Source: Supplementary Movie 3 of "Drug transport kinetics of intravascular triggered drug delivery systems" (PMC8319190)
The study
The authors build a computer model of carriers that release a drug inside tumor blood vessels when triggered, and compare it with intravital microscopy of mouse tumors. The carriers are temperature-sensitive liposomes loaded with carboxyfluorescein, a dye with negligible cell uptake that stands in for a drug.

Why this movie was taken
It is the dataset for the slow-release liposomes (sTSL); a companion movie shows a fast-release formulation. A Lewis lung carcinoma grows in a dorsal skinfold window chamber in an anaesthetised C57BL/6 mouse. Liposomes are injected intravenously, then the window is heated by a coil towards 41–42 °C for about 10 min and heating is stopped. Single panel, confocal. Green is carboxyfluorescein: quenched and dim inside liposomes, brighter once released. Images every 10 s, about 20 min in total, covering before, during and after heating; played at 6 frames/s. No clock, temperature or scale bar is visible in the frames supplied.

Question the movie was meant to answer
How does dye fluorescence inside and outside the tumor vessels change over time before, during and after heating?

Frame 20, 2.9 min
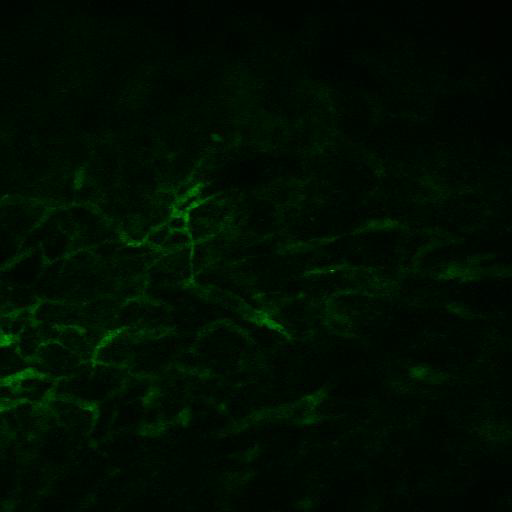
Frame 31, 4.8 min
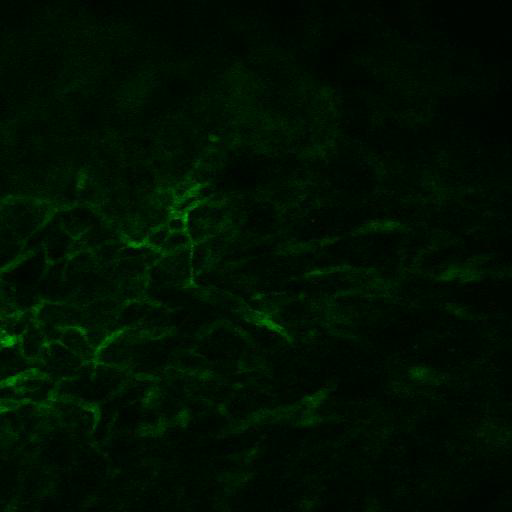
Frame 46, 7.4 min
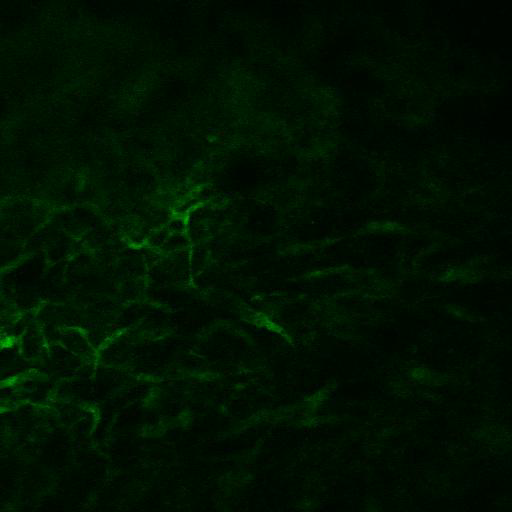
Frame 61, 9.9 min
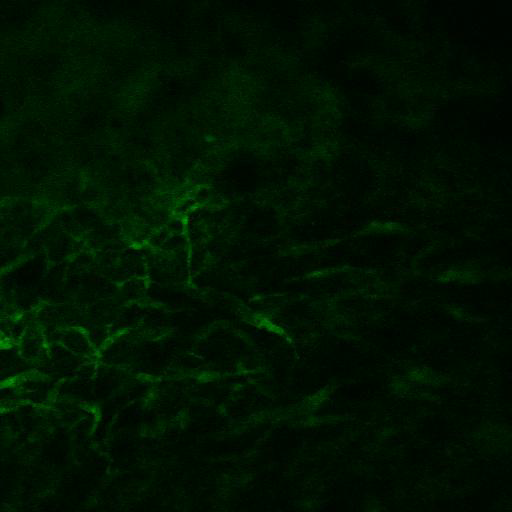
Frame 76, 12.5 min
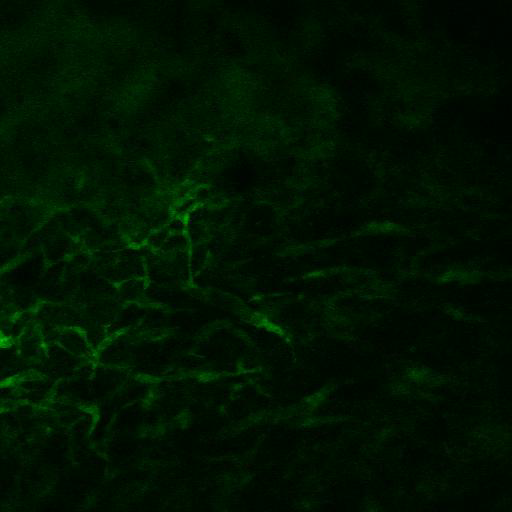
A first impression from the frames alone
The network shifts out of its early appearance and partly back over roughly 10 min, a possible hidden record of the heating period. Seen: the paired rungs at the knot base are clear at about 1.0-3.9 min, reduced to a looser single loop at about 5-12 min, and clear again from about 13.7-14.2 min. A short vessel and a far-side hooked loop seen early also fade in the middle and return after about 14 min; the far arc returns only by 17.6-18.8 min. Inference: the excursion lasts about as long as the planned heating, so warming may have swollen or displaced the tissue or window through the focal plane. If so, heating ran from roughly 3-4 to 12-14 min, the strongest early rise (before 1.5 min) came before it, and the vessel gain at 11-16 min is mostly refocusing. Breathing, anaesthesia drift or slow mechanical relaxation could do the same, and the structures do not return all at once.

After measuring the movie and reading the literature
Heating probably moves the tumour through focus
In both available movies of a warmed mouse tumour window, the tissue slides and some visible vessels are swapped for others, then the original view partly comes back; warming probably causes this, but no temperature record or unheated 20-minute movie was available to prove it.

What is missing comes first. There is no temperature log for either animal, no depth stack and no unheated 20-minute movie, so heat as the cause and movement through focus are inferences. What is seen is a partly reversible change of view in 2 of 2 heated movies.

In the slow-release movie, likeness to the first minute falls from 0.95 to 0.65 near frame 63 and recovers only to 0.70 after sideways motion is removed. About 37% of early vessel pixels are lost, against 6% from noise, and 35% of those return. The ladder, hooked loop and far arc are examples. With separate frames used for choosing and measuring, vanished vessels come back in 21 of 23 image tiles, and vessels that replaced them fade in 22 of 26. The field also slides 3.8 pixels and partly back, turning near frames 65-72. Reciprocal exchange with sliding suggests displaced tissue rather than closing vessels.

The fast-release movie repeats it: 35 of 35 and 40 of 45 tiles, measured before dye washout can interfere. Its shift begins before dye is released and mostly reverses after dye collapse at frames 55-57, although the fitted turn is earlier, at 47-48. The 37 °C free-dye movie shows almost no exchange, but lasts only 60 frames at 4 s.

Some results went against the reading. A parabola describes the main movie's shift almost as well as a heat-on/off curve, and the recovery rate was not constrained. Recovery is incomplete. The first reader's heating window of 3-4 to 12-14 min is not supported: the paper plots heating at 0-10 min, and displacement is under way from the first frames. The claim that the late vessel gain is mostly refocusing also failed: always-visible vessels brighten 16%, each frame's brightest 5% brighten 15%, and vessels chosen without late frames brighten 12%. Refocusing adds to the gain only in returning vessels.

The paper reports motion and deformation, corrects them in-plane, and applies one early mask. Its stills show the changed network without comment. Its explanations for the missing slow-release washout omit plane change; that link is possible but untested. The nearest outside paper opened, using the same kind of heated window, reports no focus shift in the passages read, and a review already describes axial motion as a known intravital artefact. This is a useful quality warning about two movies, not new biology.

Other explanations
1. Mechanical settling, anaesthesia or breathing not linked to heat (about 15%). For: only two heated movies, no unheated 20 min movie, incomplete recovery, imprecise timing. Against: partial reversal in 2 of 2 heated movies; in Movie 2 the return accelerates after dye collapse; one-way exponential fits worse in Movie 3 (rms 0.43 vs 0.12).
2. Perfusion change, vessels closing and reopening (about 5% as main cause). For: heat can alter tumour flow; always-visible vessels brighten after the turn. Against: other vessels appear as these vanish, with side motion, in both heated movies.
3. Display, compression or bleaching (under 2%). One vessel set brightens as another dims; the main movie shows only isolated near-saturated pixels.
4. Dye washout changing contrast: real in Movie 2 (the frame 56-58 similarity drop), so the frame 71-80 comparison there is confounded; the frame 29-36 comparison precedes it and shows the same result.
5. Late gain in always-visible vessels: brighter plane, recirculating dye or perfusion; not separable.

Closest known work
PMC8319190 (source, opened): reports and corrects in-plane motion and deformation; does not report a reversible vessel swap. Nearest outside paper, PMC8534089 (opened): same type of window, circular resistive heater and Zeiss 510; bolting said to aid stabilization; release during heating; no focus shift in passages read. PMC7187339 (opened): review saying lateral or axial disturbances mislead intravital measurements; same kind of artefact, no heater link in passages read. PMC4628091 (opened): heated window, liposomes; no focus shift in passages read. PMC11760603: search result only. Left as new: only the measured reversible excursion in these two movies and its survival of my in-plane registration. That heating causes focus drift is general knowledge, from memory.

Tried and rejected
Noise or duplicated frames; purely lateral motion, since the swap persists after translation registration; simple scaling, fitted affine terms under 0.4%, though the published affine/deformation pipeline was not reproduced; Movie 2's frame 56-58 similarity drop as motion (vessel washout); refocusing as the main source of the late vessel gain; heat-on/off fit for precise timing (poorly constrained).

